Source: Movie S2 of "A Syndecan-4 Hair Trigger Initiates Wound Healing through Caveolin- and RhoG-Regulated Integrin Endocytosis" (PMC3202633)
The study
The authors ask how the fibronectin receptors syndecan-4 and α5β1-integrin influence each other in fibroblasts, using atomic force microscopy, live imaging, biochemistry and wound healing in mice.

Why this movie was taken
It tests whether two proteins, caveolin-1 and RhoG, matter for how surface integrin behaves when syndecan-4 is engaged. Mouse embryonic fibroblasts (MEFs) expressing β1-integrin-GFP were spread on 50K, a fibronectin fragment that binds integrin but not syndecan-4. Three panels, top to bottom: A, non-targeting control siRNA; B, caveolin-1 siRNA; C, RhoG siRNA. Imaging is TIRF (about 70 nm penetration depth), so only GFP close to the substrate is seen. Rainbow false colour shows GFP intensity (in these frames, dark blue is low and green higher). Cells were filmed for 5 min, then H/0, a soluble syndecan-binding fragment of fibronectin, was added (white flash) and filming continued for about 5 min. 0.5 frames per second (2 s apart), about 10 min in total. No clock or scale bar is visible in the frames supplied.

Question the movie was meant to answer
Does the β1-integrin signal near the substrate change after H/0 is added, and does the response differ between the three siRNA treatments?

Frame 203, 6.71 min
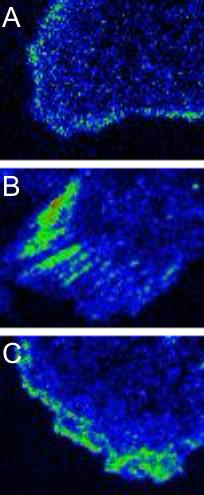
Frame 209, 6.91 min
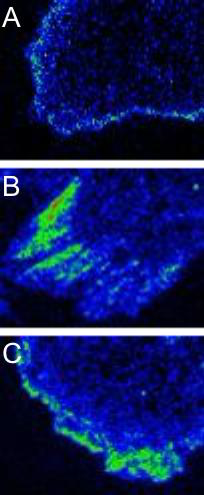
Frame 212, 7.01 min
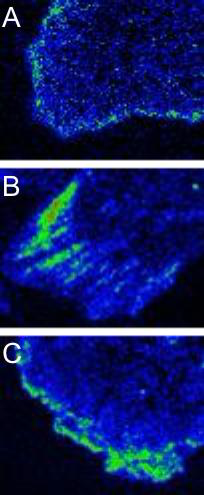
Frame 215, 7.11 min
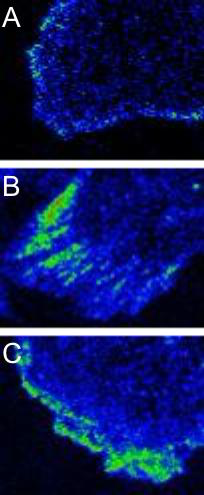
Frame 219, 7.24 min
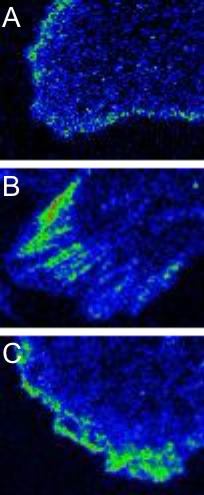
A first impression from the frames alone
The large adhesion patch breaks up into oblique bars parallel to the inner streaks. Seen: before H/0 the patch is mostly a continuous wedge with a strong core. In later close-ups its core weakens, most clearly after about 8.5 min. Its lower part separates into a distinct oblique bar and a faint end near the pointed corner, most clearly at 9.40-10.00 min. The bar lies parallel to the main inner streak. Earlier pinches along the patch (for example at 1.13 and 7.41 min) refilled, whereas the late separation recurs over several frames. Inference: β1 between tension-bearing bundles may be lost first, leaving β1 along stress fibres. The patch may therefore respond to H/0, but late and selectively. Slightly sharper focus or fading below a false-colour step could look similar.

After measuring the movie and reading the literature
Patch notch predates treatment; its tip separates late
In one cell lacking caveolin-1, the main notch that seems to split the large adhesion late was there from the first frames and stands out more as the patch dims, while a small real separation of its pointed tip does appear late, with no untreated cell to say whether the drug caused it.

What is missing comes first: no caveolin-1-depleted cell filmed for 10 min without H/0, no actin channel and no raw counts. With one cell and one patch, the cause of any late change is untested.

The first reader saw the large adhesion break late into bars parallel to the inner streaks and proposed that integrin between bundles leaves first after H/0. The bars are real. The core weakens after H/0, having risen before it. At a fixed green level the wedge and lower part are disjoint in 50% of frames 251-302, against 7-26% earlier.

The main split, however, is old. The notch between wedge and bar is present in 14 of 14 averaged blocks before H/0 and 15 of 15 after, and is relatively deeper at the start than at the end. It also shows in single frames before H/0. It looks shallowest at frames 131-162, when texture and edge sharpness dip, and blurring early frames has the same effect. Lowering the pre-H/0 signal by 5% moves the disjoint fraction in frames 51-148 from 14-19% to 40-44%. So slow dimming across a colour step accounts for most of the late appearance. A cruder piece count did not show this.

One part of the reader's description holds. The bar separates from the faint pointed tip in 0 of 14 blocks before H/0 and 7 of 15 after, mostly from frame 243, and in 39 of the last 52 frames. This is a ratio, so colour steps do not explain it, and sharper early frames lacked it. The right half of the gap below the patch also deepens from about frame 163, though its leftmost part does not. Both speak for a local change. They do not show that H/0 caused it: the bundle slides inward from the start, and intensity was already shifting from tip lobe to bar before H/0. The core falls about as much as bar and tip, which is not what selective loss between bundles predicts. I infer ordinary remodelling of a sliding adhesion, a process known from other settings.

The paper says this integrin was unaffected and plots about 1-2% loss per minute before and after H/0. Figure 3F shows the bars as distinct before H/0. Whole-adhesion averages would miss a tip separation. Figures 2 and S2 add nothing on it, and searches found no report. The remainder is one weak, uncontrolled case; score low.

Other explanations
1. Late selective H/0 response: beta1 between bundles goes first. For: bar-to-tip dip in 0/14 pre and 7/15 post blocks; right half of lower gap deepens from about frame 163. Against: the main notch is no deeper than at the start; the core, which should be kept, falls as much as bar or tip; the leftmost part of the lower gap is unchanged; no untreated control. About 0.12.

2. Display or focus artefact only. For: disjoint fraction is very sensitive to dimming; blur at 131-162. Against: the bar-to-tip dip is a ratio, independent of colour level, and survives smoothing; edge steepness does not correlate overall with notch depth (rho 0.20, p 0.30). About 0.06.

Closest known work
PMC3202633 (source, opened in passages and figures): same cell, bars visible before H/0 in Fig 3F; late tip separation not described in passages read.

PMC11217342 (opened in passages), nearest process: focal adhesions slide centripetally and disassemble after microtubule targeting. Same: inward slide with fading. Differs: optogenetic trigger, no syndecan-4 ligand or caveolin-1 knockdown, no passage on splitting returned.

PMC8007706 (opened in passages): inward-sliding adhesions in cells with a beta3 integrin mutant. Differs in integrin and cause.

PMC6435757 (opened in passages): RhoG loss gives larger, longer-lived adhesions; adhesions move inward as they mature.

PMC3898272 (opened): correction, unrelated to this movie.

PMC5678369 and PMC3323582: abstract openings only, caveolin-1 level and adhesion assembly or turnover.

Left as new: only the late bar-to-tip separation in one H/0-treated caveolin-1 knockdown cell, a case of ordinary adhesion remodelling. My searches found no report of it.

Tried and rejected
- My first dimming test counted separate pieces and did not reproduce the late split. It counted any piece in the region, so I replaced it with the wedge-bar saddle itself, which does reproduce it. Both are reported. When both lobes must stay above the level after smoothing at sigma 2, a 10% dimming overshoots in early frames (0.71-0.84), so the match is approximate.
- My first draft called the finding mainly an artefact; the tip-dip count made me withdraw that.
- First-to-last post-block falls (wedge -16%, trough -19%, bar -10%) look like selective trough loss, but the first post block is blurred. From frames 101-140 the wedge falls 11%, trough 6%, bar 2%.
- Edge steepness against notch depth: rho 0.20, p 0.30; against depth relative to wedge and bar together: rho 0.45, p 0.014, blocks not independent. Blur is claimed only for frames 131-162.
- Phase-correlation registration jumped by about 2 px; replaced. Wedge-to-right-bar saddle had touching windows; not used.
- Positive control: panel A edge falls 1.43 to 1.00 after H/0; panel C patch 1.56 to 1.55; panel B brightest 5% falls 1.91 to 1.66, a modest drop that the paper's average does not show.

